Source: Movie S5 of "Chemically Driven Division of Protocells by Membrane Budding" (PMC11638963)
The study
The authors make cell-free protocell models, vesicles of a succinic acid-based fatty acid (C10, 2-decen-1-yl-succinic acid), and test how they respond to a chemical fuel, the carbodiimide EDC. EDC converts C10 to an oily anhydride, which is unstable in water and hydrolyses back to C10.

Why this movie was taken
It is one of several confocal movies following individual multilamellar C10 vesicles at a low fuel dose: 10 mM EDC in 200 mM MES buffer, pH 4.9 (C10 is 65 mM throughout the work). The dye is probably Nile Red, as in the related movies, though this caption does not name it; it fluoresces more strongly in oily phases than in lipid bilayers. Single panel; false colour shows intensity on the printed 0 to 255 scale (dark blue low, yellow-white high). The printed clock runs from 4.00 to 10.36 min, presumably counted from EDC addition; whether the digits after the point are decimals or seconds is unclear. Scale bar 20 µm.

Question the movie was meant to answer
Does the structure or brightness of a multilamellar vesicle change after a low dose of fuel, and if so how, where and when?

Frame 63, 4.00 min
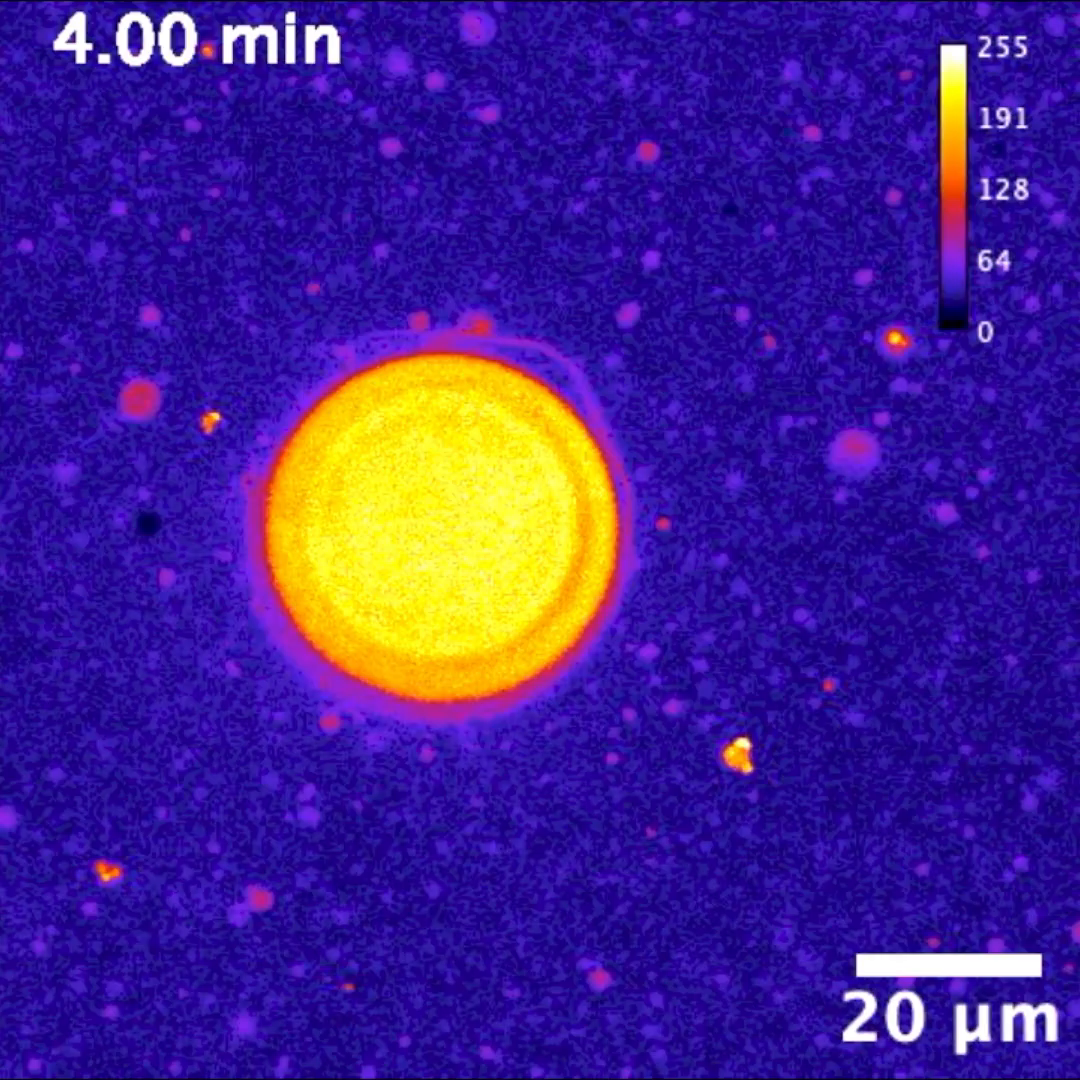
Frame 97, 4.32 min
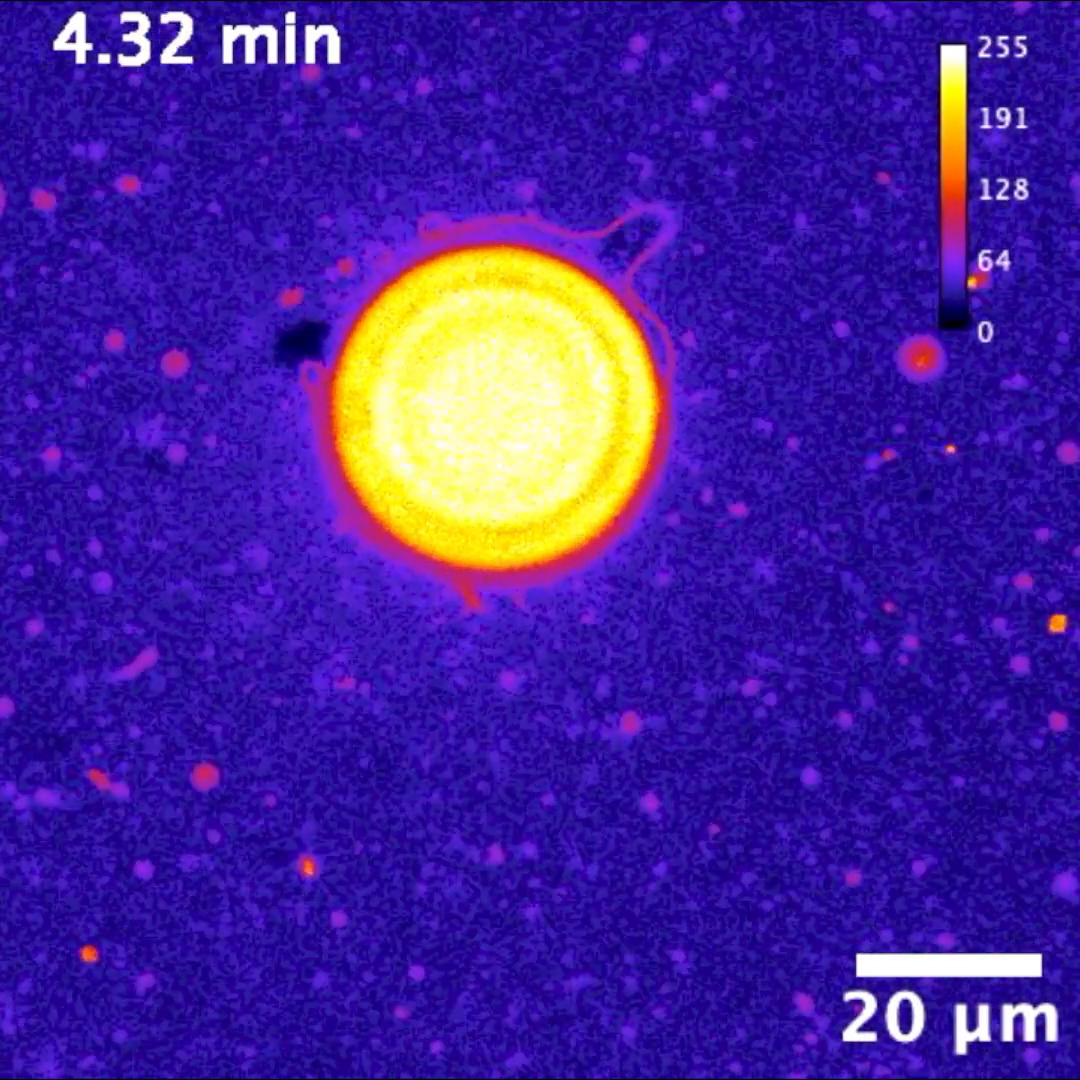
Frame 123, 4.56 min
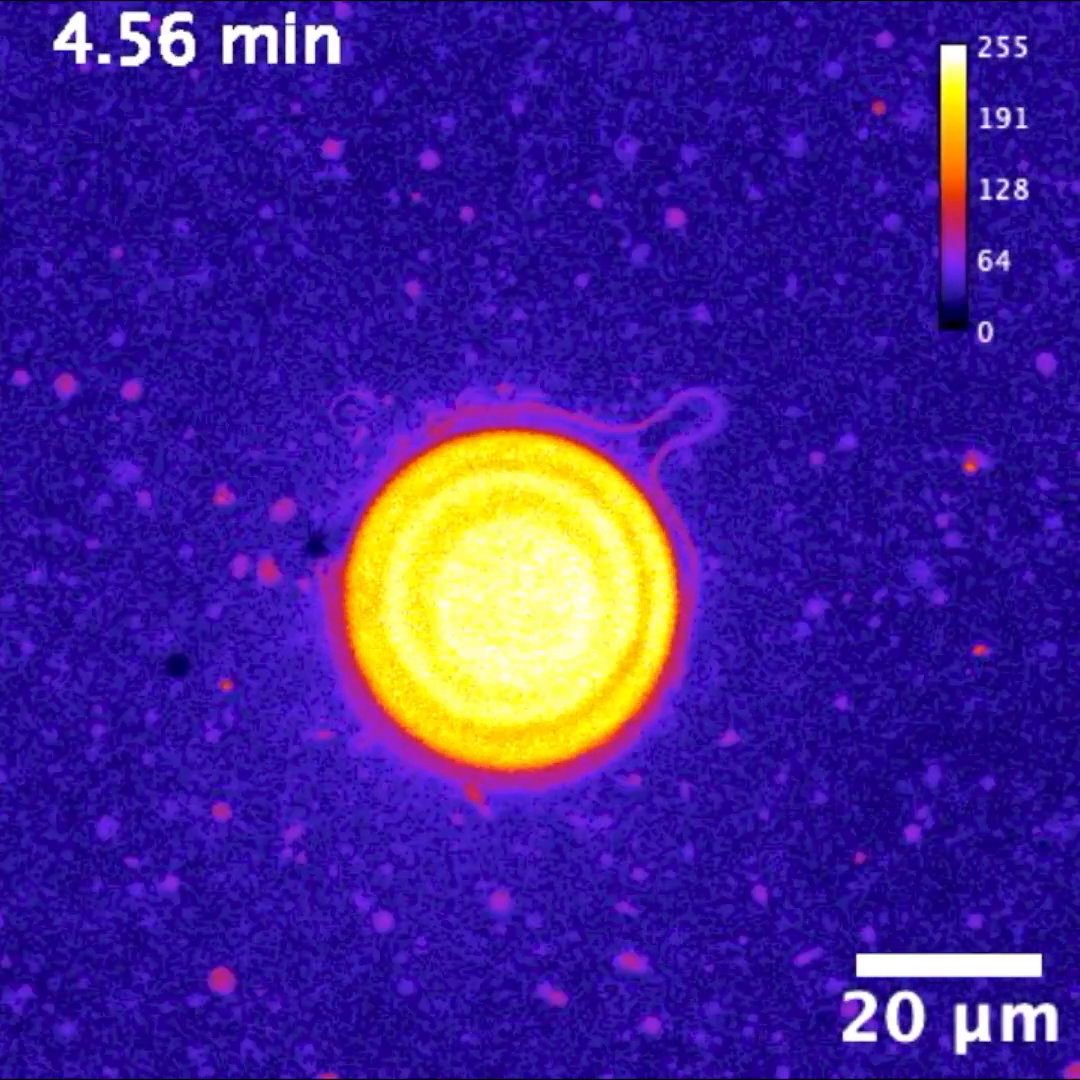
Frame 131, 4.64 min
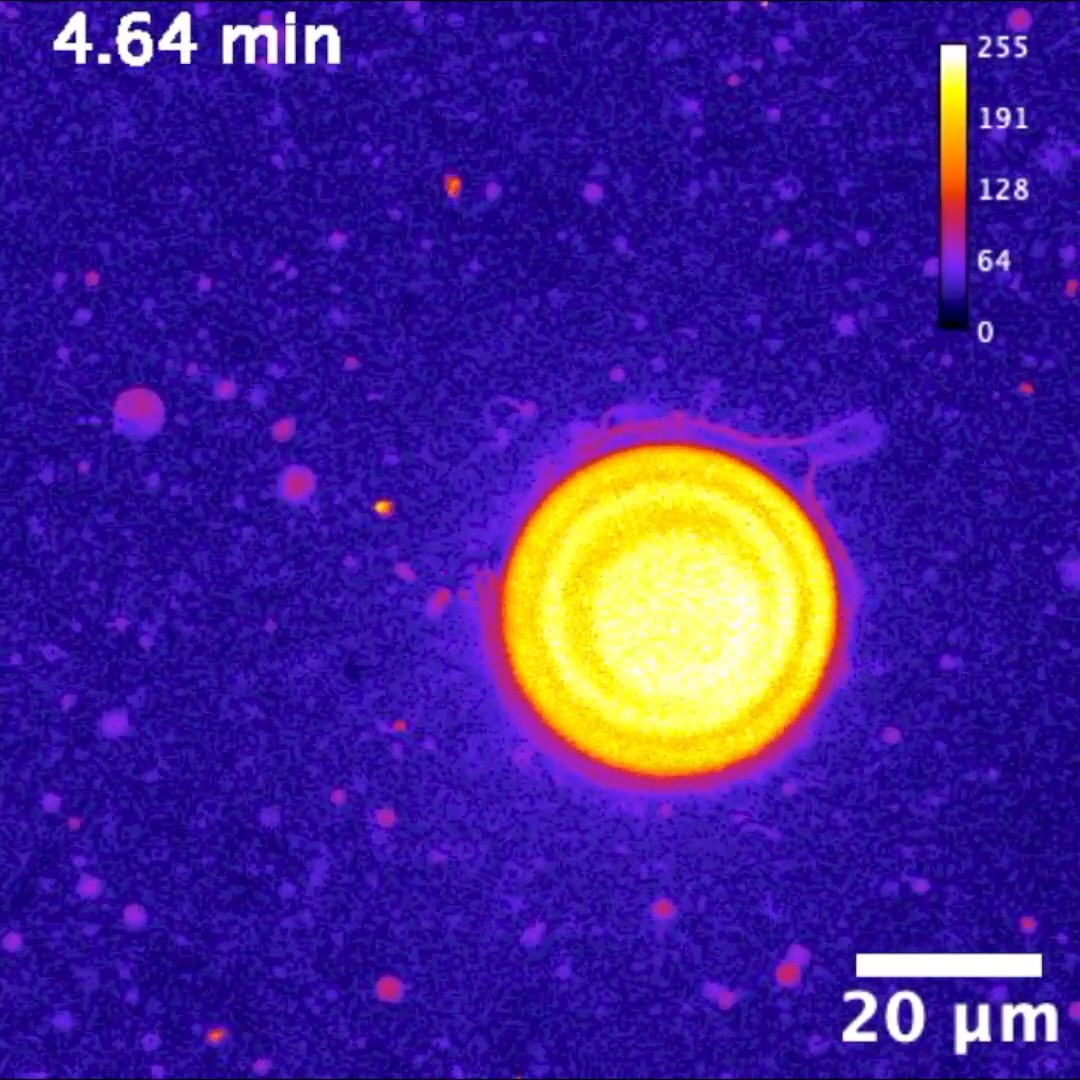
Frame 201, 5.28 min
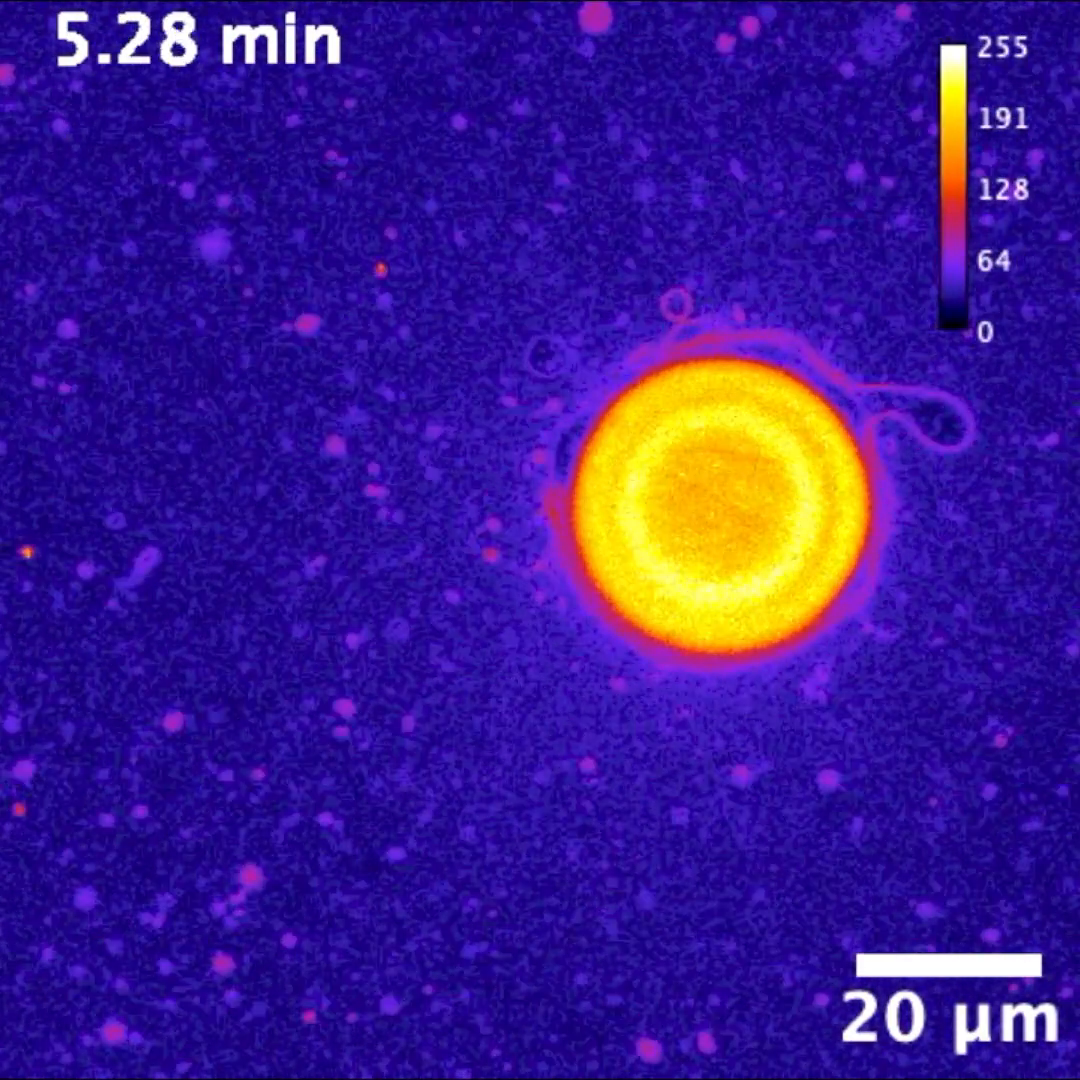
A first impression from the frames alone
One interlamellar zone clears selectively and reveals a sharp inner ball. Seen: at 4.00 min the interior inside the shell is almost uniformly dye-rich. A dim band appears around the core by about 4.5 min. By 6.2-6.4 min a sharp, roughly 28 µm ball sits in a much dimmer gap. In 40 µm sections (about 4.2 vs 10.36 min, earlier notes) shell and ball fall to about 40% of their signal but the gap to about 18%. The ball keeps its width and a sharp edge, so it is not visibly eroding. Established: Nile Red-type dyes brighten in oil, and the anhydride hydrolyses to C10. Inference: one radial zone loses oil, dye or lamellae while the compact stacks beside it do not. The layers may therefore differ in composition or packing and respond to fuel differently, giving compartments without a new boundary being built. An unfuelled sample could show the same effect.

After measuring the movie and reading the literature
One zone in a layered vesicle dims fastest
In the one fuelled vesicle measured, the zone between a dense inner ball and the outer layers lost more dye signal than either of them, but the ball's sudden sharp appearance came from refocusing onto a structure that was probably already there, and no unfuelled control shows whether the fuel caused the dimming.

What is missing comes first. This is one vesicle, with no frame before fuel, no unfuelled time course and no dark interval. Edge sharpness and single-pixel clipping were not tested. The cause of the dimming is therefore open.

The sudden appearance of a sharp ball is a focusing event. The vesicle's apparent diameter rises from about 33.5 to 50 µm and returns to 33 µm within 0.6 min, and similar sweeps recur around 7.9 and 10 min. The ball appears, disappears and reappears with them. Before 6.1 min no section wider than 41 µm was filmed. A brighter core is nevertheless present from 4.0 to 4.9 min; it slides off-centre and leaves the section. Vesicles prepared without EDC also have bright or off-centre cores with dimmer surroundings, so the ball was probably already there.

The selective dimming survives the focus check. In sections of about 40 µm, shell and ball fall to 39% and 37% between 4.24 and 10.36 min, while the gap falls to 17%, or 21% when read at the sides. The gap falls more than the shell in 3 of 3 section classes. With focus roughly parked, the gap lost more than shell and ball in 5 of 6 stretches, one of them by a margin too small to weigh. The stretch at 5.12-5.6 min went the other way: the gap kept 0.97 and the shell 0.88. Near the equator the ball also dimmed more than the shell, its ratio falling from 1.17 to 0.99, so the two dense bodies do not behave identically.

My preferred explanation is that an unevenly packed vesicle was brightened throughout by fuel, and that its looser zone then lost oil-related signal more completely than the compact parts. Bulk anhydride decays over the same minutes, and the authors describe anhydride shielded from water as slow to hydrolyse. That the lost signal is oil is inference; haze, bleaching, water entry or repacking may contribute or replace it.

The three other 10 mM C10 movies opened share nested or ringed architecture by eye, but the dimming was not measured in them. The two 23 mM movies become uniform droplets.

The paper prints this vesicle in Fig. S16 with ball and gap visible, but marks only new outer membranes. It is the only paper opened; searches found no direct precedent. What is left as new is a measured zone difference in a single vesicle. Full z-stacks with and without fuel at equal light dose would decide it.

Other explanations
1. Focus change alone: explains the sudden ball. It does not explain the gap/shell fall in 3 of 3 matched classes or in 5 of 6 parked stretches. As sole cause of dimming 0.1.
2. Falling optical haze: bulk turbidity falls in the same minutes (Fig. 2C), and scattered light could fill the gap early. Not tested (edge sharpness was not measured). Against it as the only cause: separate shell layers are resolved at 4.2-4.6 min. As main cause 0.2.
3. Bleaching or dye depletion: continuous scanning and a background fall of 28 to 13 (partly depth) fit a general loss. A faster loss in the gap needs quicker bleaching or slower resupply there. Not testable here. 0.15.
4. Water entry, or lamellae leaving or repacking: fits a deformable zone and a ball that also dims somewhat more than the shell near the equator. Nile Red intensity cannot separate it from oil loss. 0.15.
5. Display or detector compression at early times: could hide early contrast, but the ratio keeps falling after 6 min at lower signals. 0.05 as sole cause.

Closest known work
PMC11638963 (source; the only paper opened): the same vesicle in Fig. S16, cores and dim zones without EDC in S6 and S8c, and the statement that anhydride shielded from water hydrolyses slowly. Left as new: only the measured, faster signal loss of one zone in one vesicle, not its cause.
Search openings only, not opened: PMC5520059 (carbodiimide-fuelled anhydride colloids; same chemistry class, no layered vesicles); PMC6381169 (vesicle-to-sponge droplets through multilamellar forms; heat-driven); PMC4770187 (review of nested vesicles; not fuel-driven).
Seven searches returned no report of one radial zone of a fuelled multilamellar vesicle clearing first; they match titles and abstracts only.

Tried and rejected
Rejected: the ball forms or condenses at 6.2-6.4 min (it comes and goes with focus). Rejected: focus alone explains the dim gap. Rejected: the ball erodes (28.1-28.8 µm wide at 9.0-10.3 min). Against my reading: parked stretch 5.12-5.6 min, gap 0.97 against shell 0.88, and ball/shell falling 1.17 to 0.99 near the equator. Failed: the first decoding script returned nothing and was redone at half resolution. Not done: edge sharpness over time, single-pixel clipping, zone measurements in other movies, opening a second paper; the call budget was used. Frames after 743 are a held image and were excluded.

